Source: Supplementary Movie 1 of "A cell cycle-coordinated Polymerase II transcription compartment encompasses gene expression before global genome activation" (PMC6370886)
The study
The authors image transcription of native genes in living early zebrafish embryos, during the rapid cleavage divisions around the time the embryo's own genome is switched on. They use fluorescently tagged antisense morpholino oligonucleotides that bind chosen transcripts, so no transgenic reporter of the gene is needed.

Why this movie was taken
It is part of the basic description of miR430 primary microRNA expression in normally developing embryos. The embryo was injected at the single-cell stage with a combination of miR430-targeting morpholinos (green, reports miR430 primary transcripts where they accumulate) and mRuby3:H2B fusion protein (red, labels chromatin, so it shows nuclei and mitotic figures). Single panel, lightsheet microscope, filmed live from the 128-cell stage, one frame every 63 s for about 2 h 5 min; elapsed time is printed at top left. Whether the view is a maximum projection of the z-stack is not stated for this file. Scale bar 50 µm.

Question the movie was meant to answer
When and where is miR430 transcript signal detectable in the nuclei of the early embryo, and how does it relate to the cell divisions?

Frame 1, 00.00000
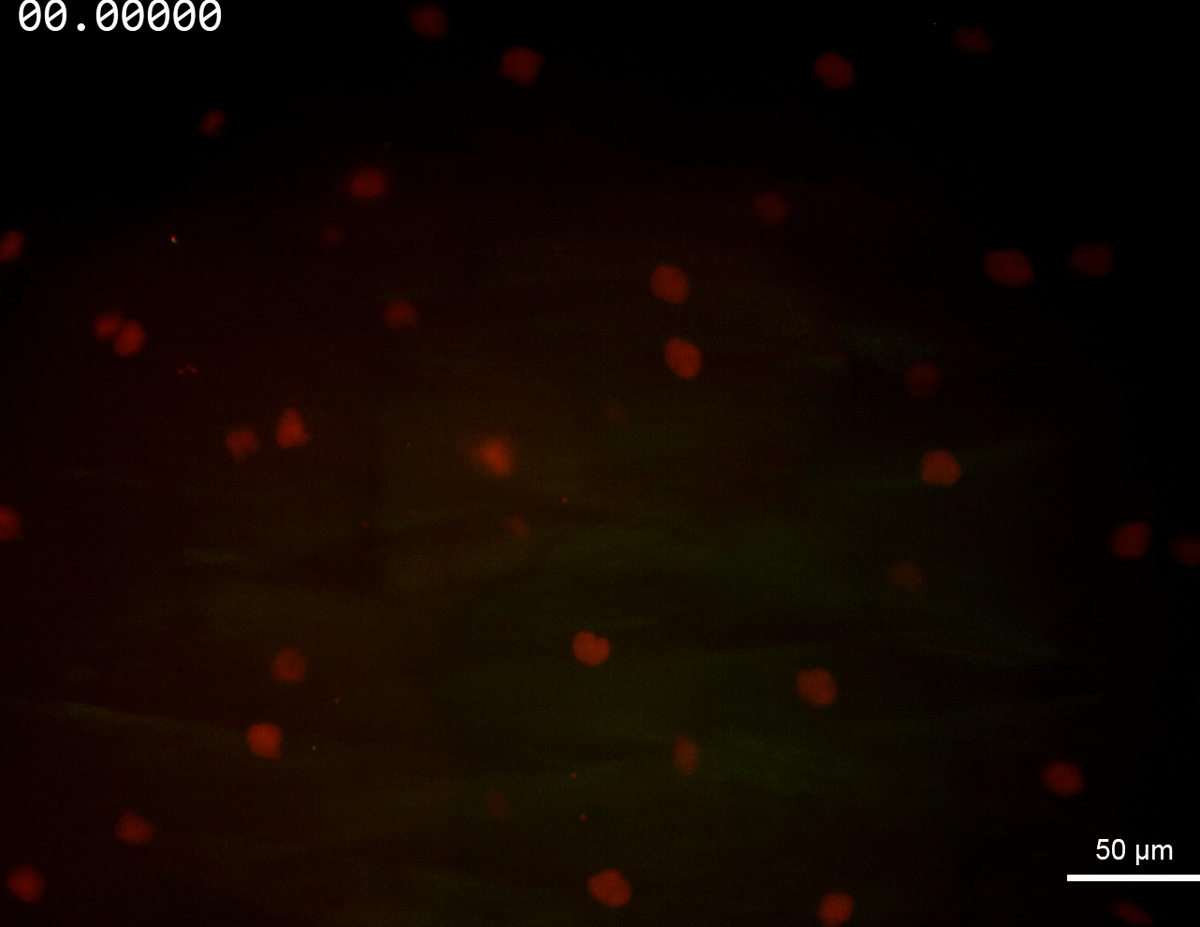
These are the blastomeres of a cleaving zebrafish embryo, at the 128-cell stage according to the background. At this age the cells normally divide about every 15 minutes, alternating between DNA replication and mitosis with almost no gap phases, and run on maternal mRNA and protein while the embryo's own genome is largely silent. miR430, a multicopy cluster on chromosome 4, is known from other work to be among the first genes transcribed, and its microRNAs later help clear maternal mRNAs. Tagged morpholinos should concentrate where many primary transcripts gather, so an active locus should appear as a spot inside a nucleus. The experiment asks in which cycle, and at which phase of it, that happens.

At this moment the cells are mostly in interphase: H2B fills rounded, fairly smooth nuclei, with no clear metaphase plates or separating anaphase chromosomes. A few nuclei are notched or lobed, possibly because they are still rounding up after mitosis, when each chromosome set reassembles from small chromosome-containing vesicles. No nucleus shows a distinct miR430 focus. The morpholino gives only a faint, diffuse haze between nuclei, probably unbound probe and background, so transcripts are either absent or too few to detect.

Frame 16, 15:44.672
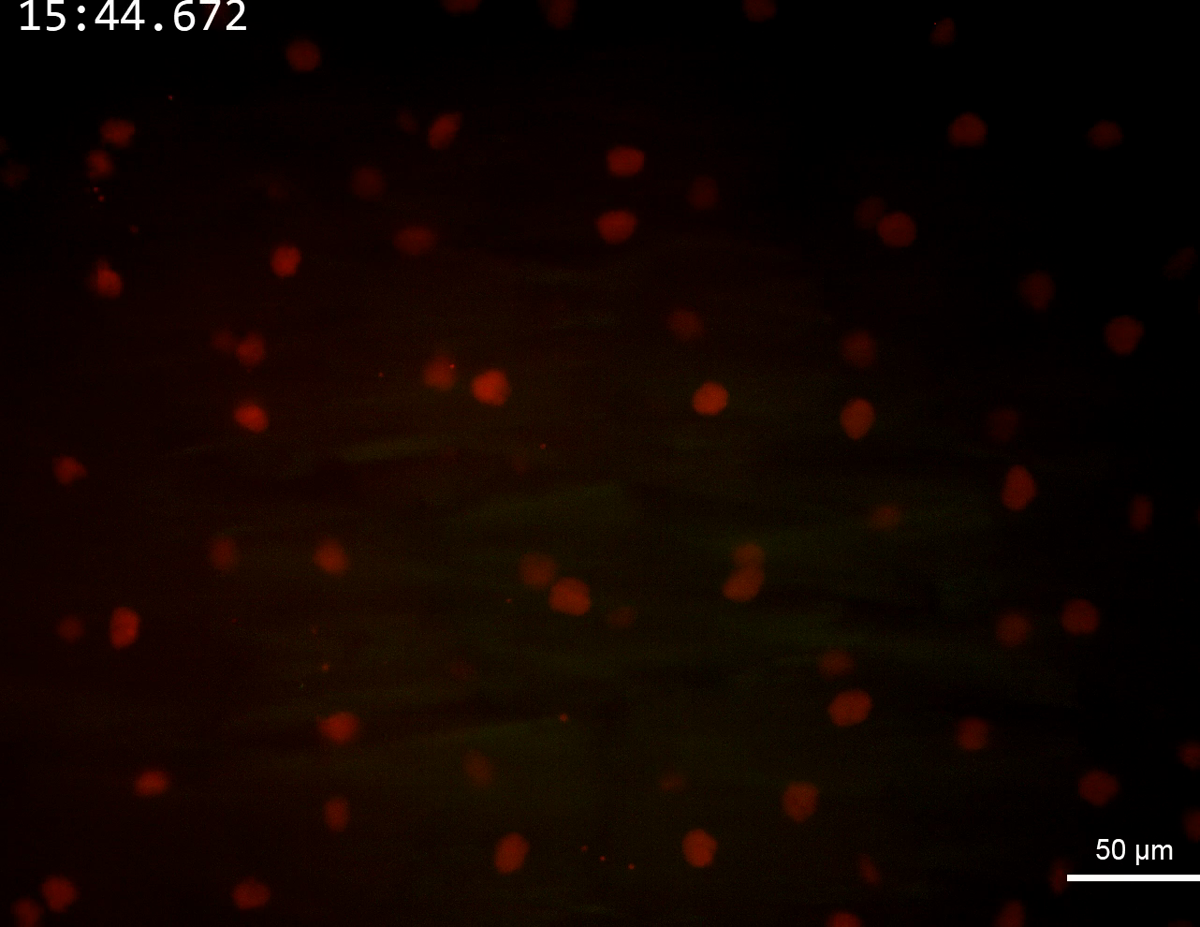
The blastomeres complete one full division in about 15 minutes, presumably entering the 256-cell stage, with still no detectable miR430 transcription. The nuclei first rounded and swelled, including the notched ones, which supports the earlier idea that they were still reassembling after mitosis. The rapid swelling probably reflects nuclear import and chromatin decondensation, alongside DNA replication.

By 5:15 chromatin was condensing, and cells on one side of the field already had metaphase plates. By 8:24 most others had followed, some plates seen edge-on and others face-on as rosettes, and most lasted about four to five minutes. Sister sets began separating on the leading side by about 9:27 and on the opposite side by about 12:36, so mitosis swept across the cells as a wave. In other early embryos, such waves reflect coupled or graded Cdk1 activity.

Smooth nuclei, now roughly twice as many, have re-formed. The morpholino shows no nuclear focus at any phase sampled, so any transcription in the completed interphase was too weak or brief to detect; the new one has just begun.

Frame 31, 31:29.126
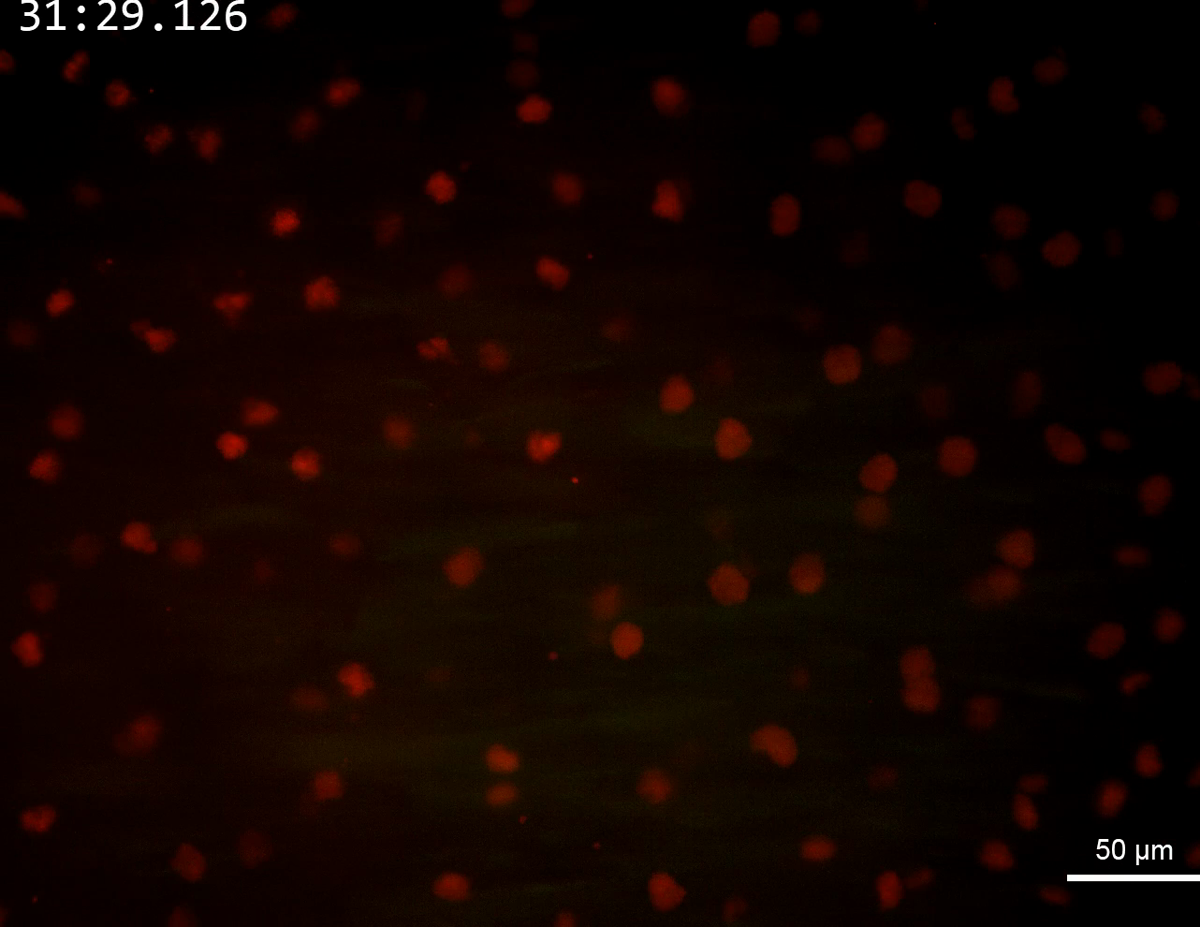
The blastomeres run through another complete cycle in about 16 minutes, presumably reaching the 512-cell stage, and in its interphase they make their first detectable miR430 transcripts. The previous interphase showed none, but from about 19 minutes small morpholino foci appear inside swollen nuclei, first on the leading side and by 21 to 22 minutes on the trailing side. They reach about ten of some 70 nuclei, a few with two foci. Several persist over successive frames and brighten, so they are unlikely to be noise. All are gone once H2B condenses, around 23 to 24 minutes. Transcription is therefore possible in so short an interphase, but few loci reach the detection limit before mitosis.

Mitosis again passes as a wave. H2B condensed into plates first in scattered cells on the leading side, around 21 minutes. By 26:14 those cells had separated their sister chromosomes while cells on the opposite side still held metaphase plates, a lag of roughly 2 to 4 minutes.

That gradient persists now: the leading cells have smooth, rounded nuclei, while the trailing ones are compact and lobed, fitting nuclei still merging from chromosome-containing vesicles. The new nuclei carry no focus yet.

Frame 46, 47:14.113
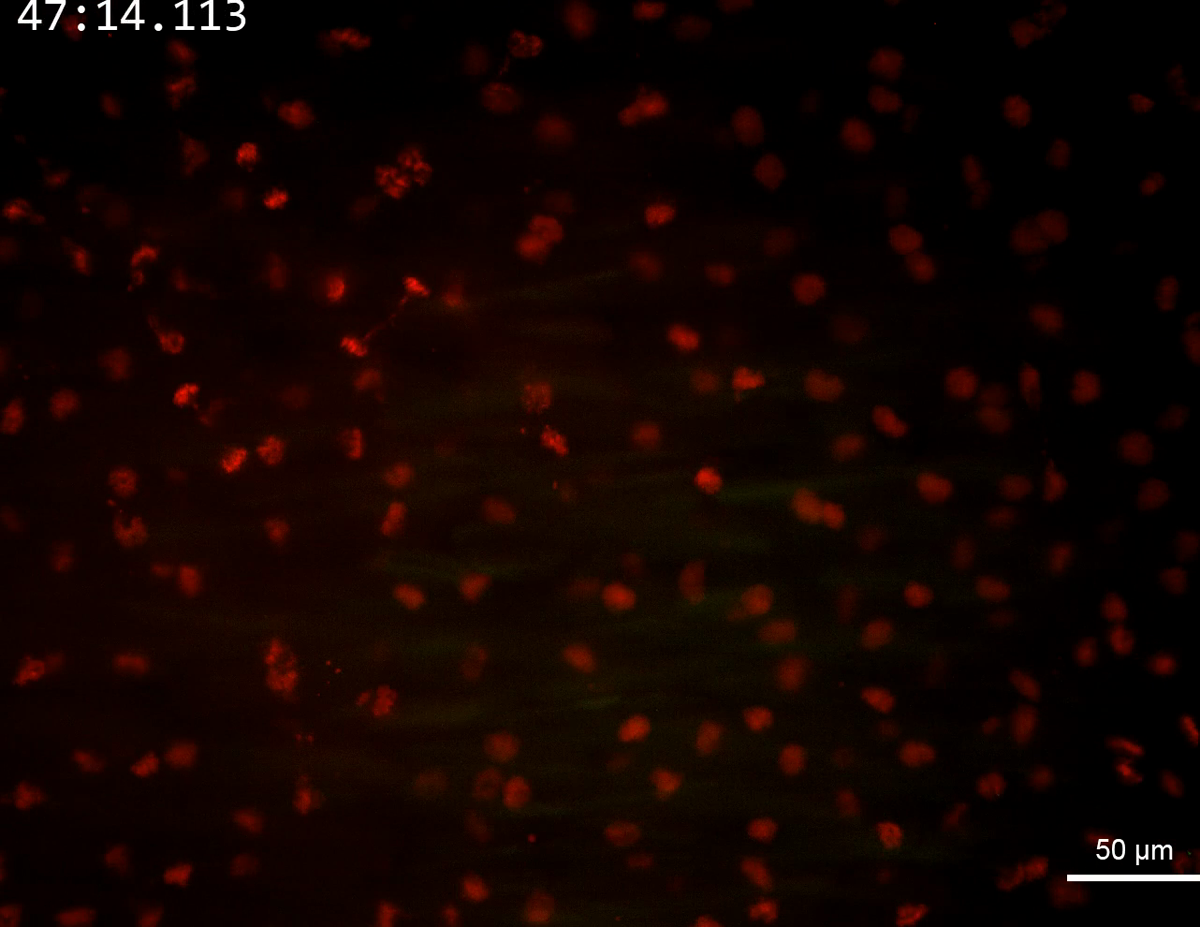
The blastomeres transcribe miR430 again in the presumed 512-cell interphase, in more nuclei and more brightly than one cycle earlier, when about a tenth carried foci. The first foci appear at 33:35 to 34:38 in leading nuclei, and by 35:41 up to half of the nuclei there have one or two. Trailing nuclei follow and peak around 38 minutes, when foci are brighter. At most about a third of all nuclei are marked at once. Two foci fit the two chromosome 4 homologues.

The foci disappear as H2B condenses: only traces remain on condensing chromatin, and most metaphase plates show none. Mitotic entry probably stops elongation and releases nascent transcripts, dispersing the bound probe. The foci follow the mitotic wave, so local cell-cycle phase appears to set their timing, and loss comes first where mitosis comes first.

Leading cells have already rebuilt rounded nuclei, without foci. Among the trailing cells, one sister pair is joined by a chromatin bridge and several nuclei have scattered fragments. These probably reflect incompletely replicated or entangled chromosomes, or stress from injection or light.

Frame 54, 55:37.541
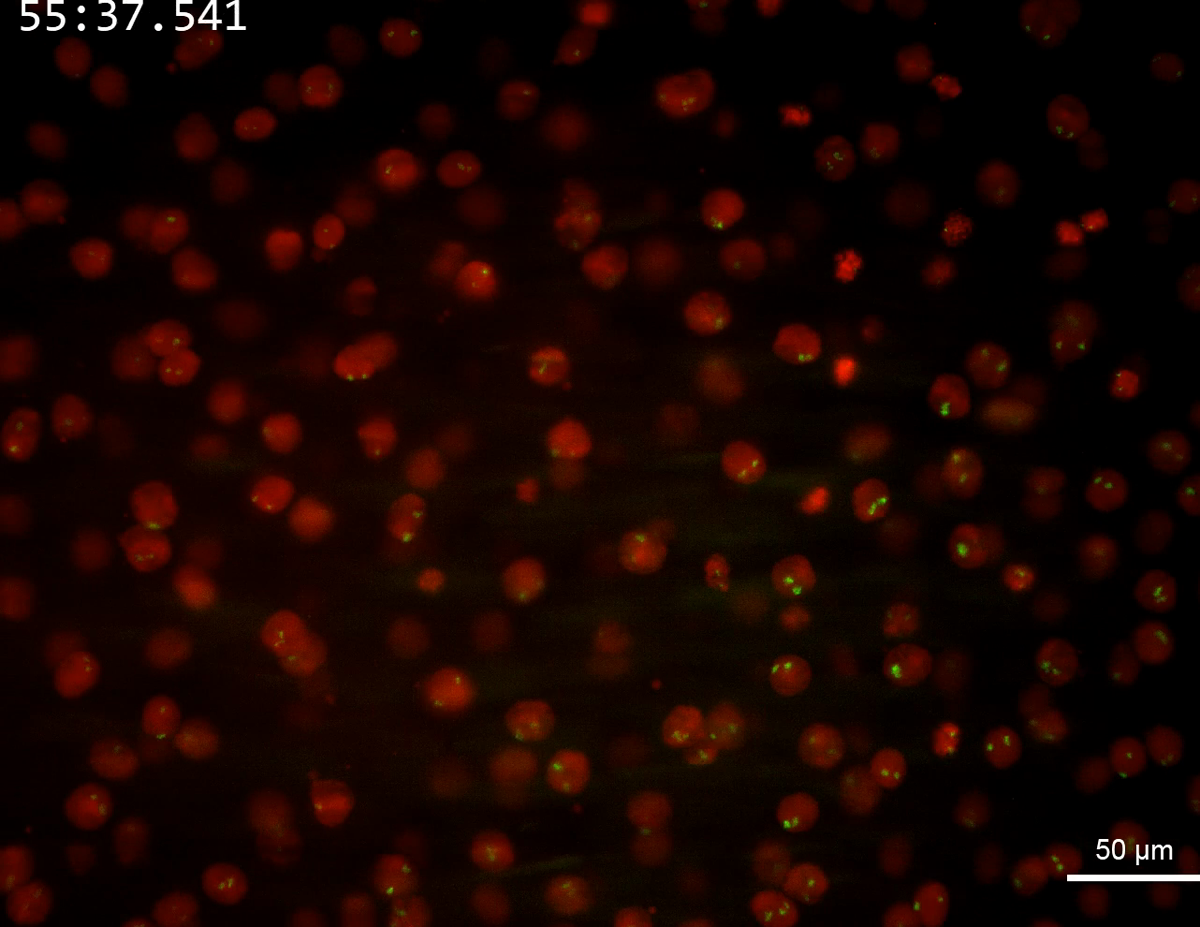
The blastomeres switch miR430 on again in the next interphase, presumably at the 1,000-cell stage, and this time across nearly the whole field, with well over half of the nuclei marked. The leading nuclei, already rounded at 47:14, have almost no foci until 49:20 to 50:22, so transcripts take a few minutes of nuclear swelling to reach a detectable level. Foci then brighten and spread to the trailing nuclei by 53:31 to 55:37, repeating the earlier lag and supporting local cell-cycle phase as the timer. About half of the marked nuclei hold two foci or clusters, some elongated, probably transcripts gathered along the repeated miR430 genes of each homologue.

Some cells, mostly on the leading side, have already condensed their chromatin and have few or no foci, while neighbours still transcribe brightly. Mitotic entry therefore ends the signal cell by cell, and neighbours are no longer tightly synchronous.

The chromatin bridge has broken into fragments by about 48 to 49 minutes, and both sister nuclei re-form and make foci, so that segregation error did not prevent miR430 activation.

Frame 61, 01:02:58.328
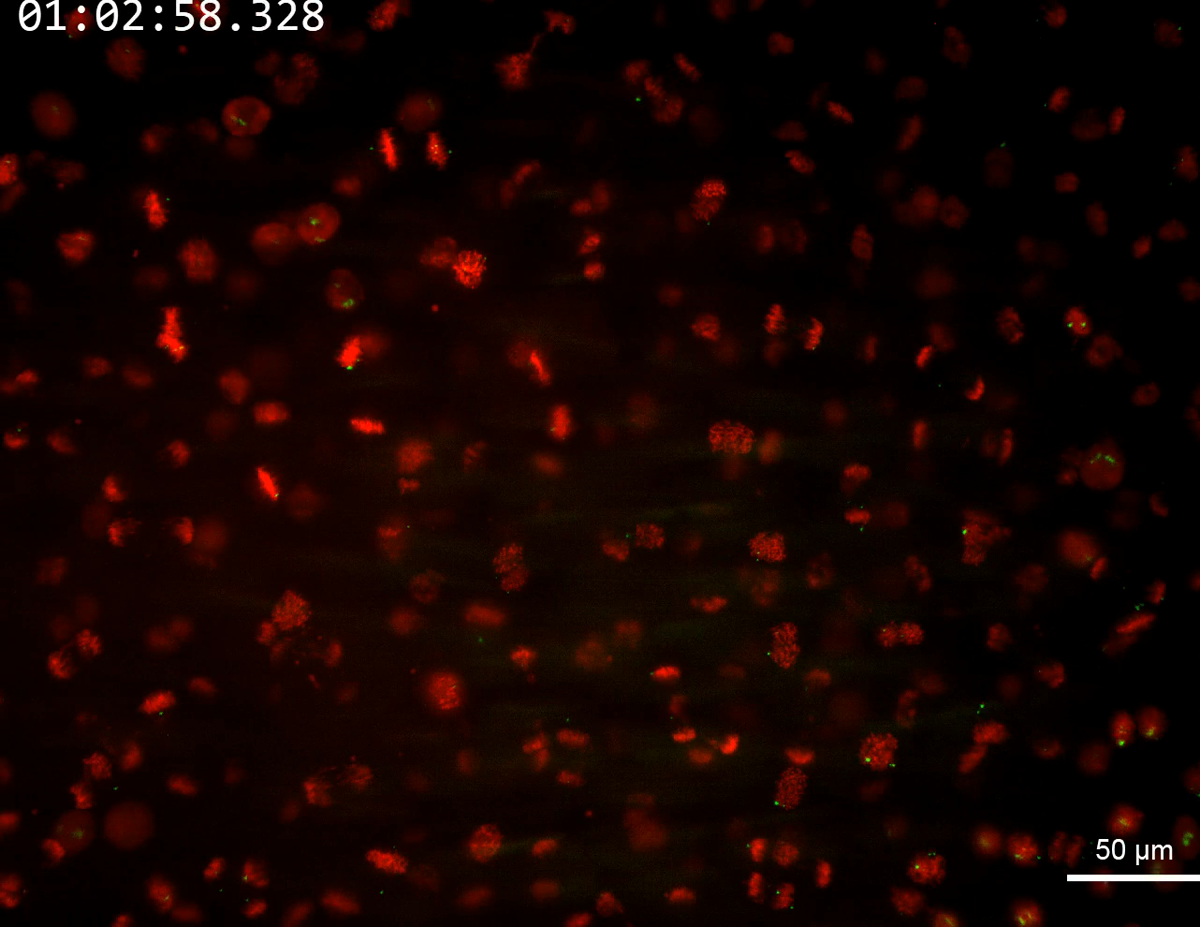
The blastomeres shut miR430 down again as they divide, and the signal now shows where its transcripts go. Foci are most widespread in swollen nuclei around 55:37 to 56:40. They stay visible as those nuclei shrink and condense by about 57:43, then break into small specks. By 1:00:52 some specks lie just outside metaphase plates, and a few persist now. Probably RNA polymerase is displaced and transcripts leave the chromatin as small RNA clusters once the nuclear envelope opens. This refines my earlier account: some released signal remains as discrete particles rather than dispersing at once.

Division is increasingly staggered: leading cells have small, re-forming nuclei, many others hold plates, rosettes or separating chromosome sets, and a few scattered cells keep large, smooth nuclei, some with bright foci. These late cells have had longer to transcribe, consistent with interphase length limiting the signal. Mitosis peaked about 19 minutes after the previous round, against 16 to 17 before, so the cycle is already lengthening slightly as the mid-blastula transition approaches. Stalling from DNA damage or an earlier failed division could still explain individual late cells.

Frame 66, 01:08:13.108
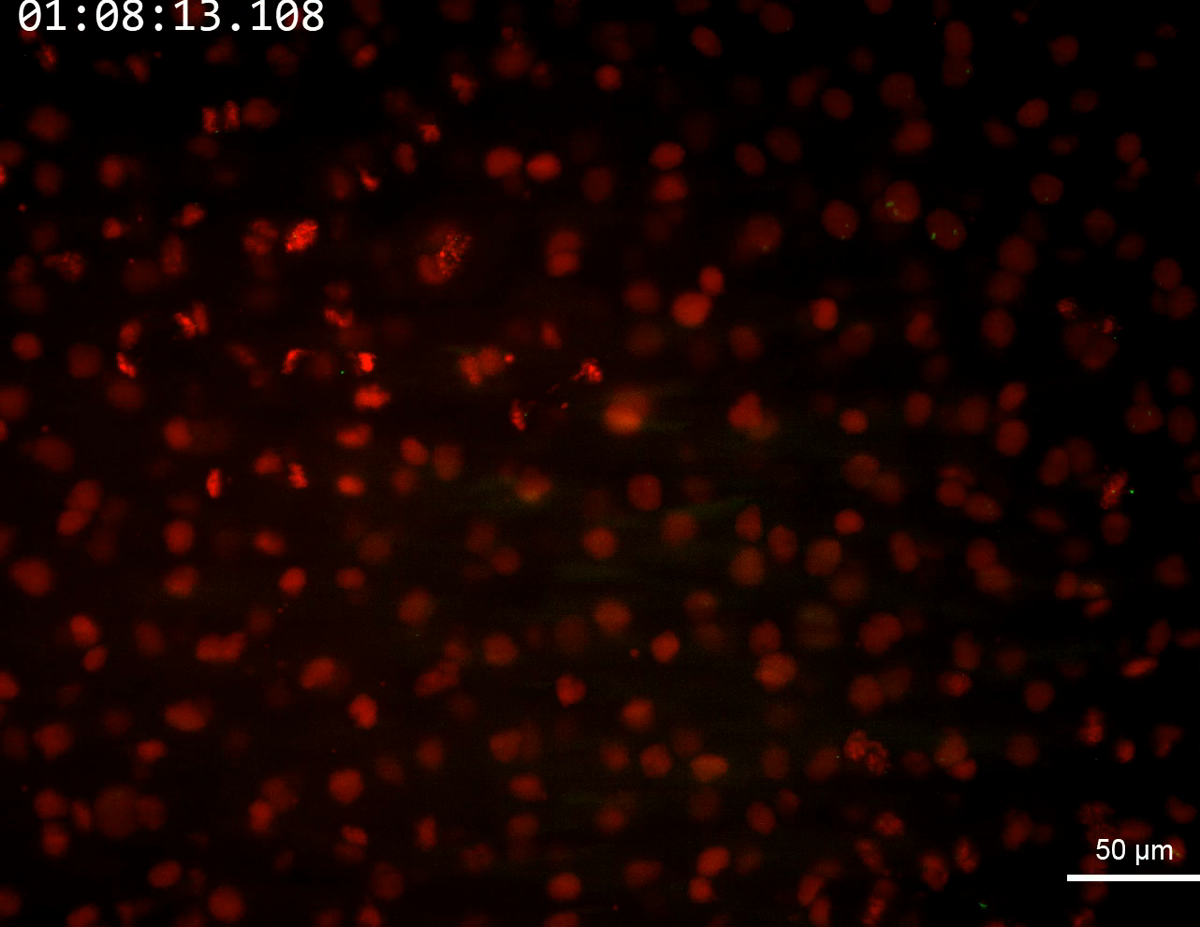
Most blastomeres finish this division and start a new interphase, presumably the 2,000-cell stage. Smooth, rounded nuclei have replaced most plates, and most lack miR430 foci. A few of the larger nuclei on the leading side already carry small foci, so transcription is restarting where nuclei re-formed first.

The late cells with bright foci mostly were delayed rather than arrested. Their nuclei condensed around 1:04 to 1:06, and their foci shrank to traces as plates formed. One large, smooth nucleus without foci has not divided and may be truly stalled.

In one late cell, a transcript particle beside the metaphase plate stays between the sister chromosome sets as they separate, and is still faintly visible there. It is therefore not carried with the chromosomes and will probably be left in the cytoplasm.

Another late cell leaves chromatin fragments between its separating sets. A rosette that looks unusually large around 1:04 overlaps a neighbouring cell's chromatin, so its size says little about chromosome number. It does stay unseparated for about five minutes, at the upper end of what plates lasted in the first divisions, and keeps transcript specks on and beside its chromosomes.

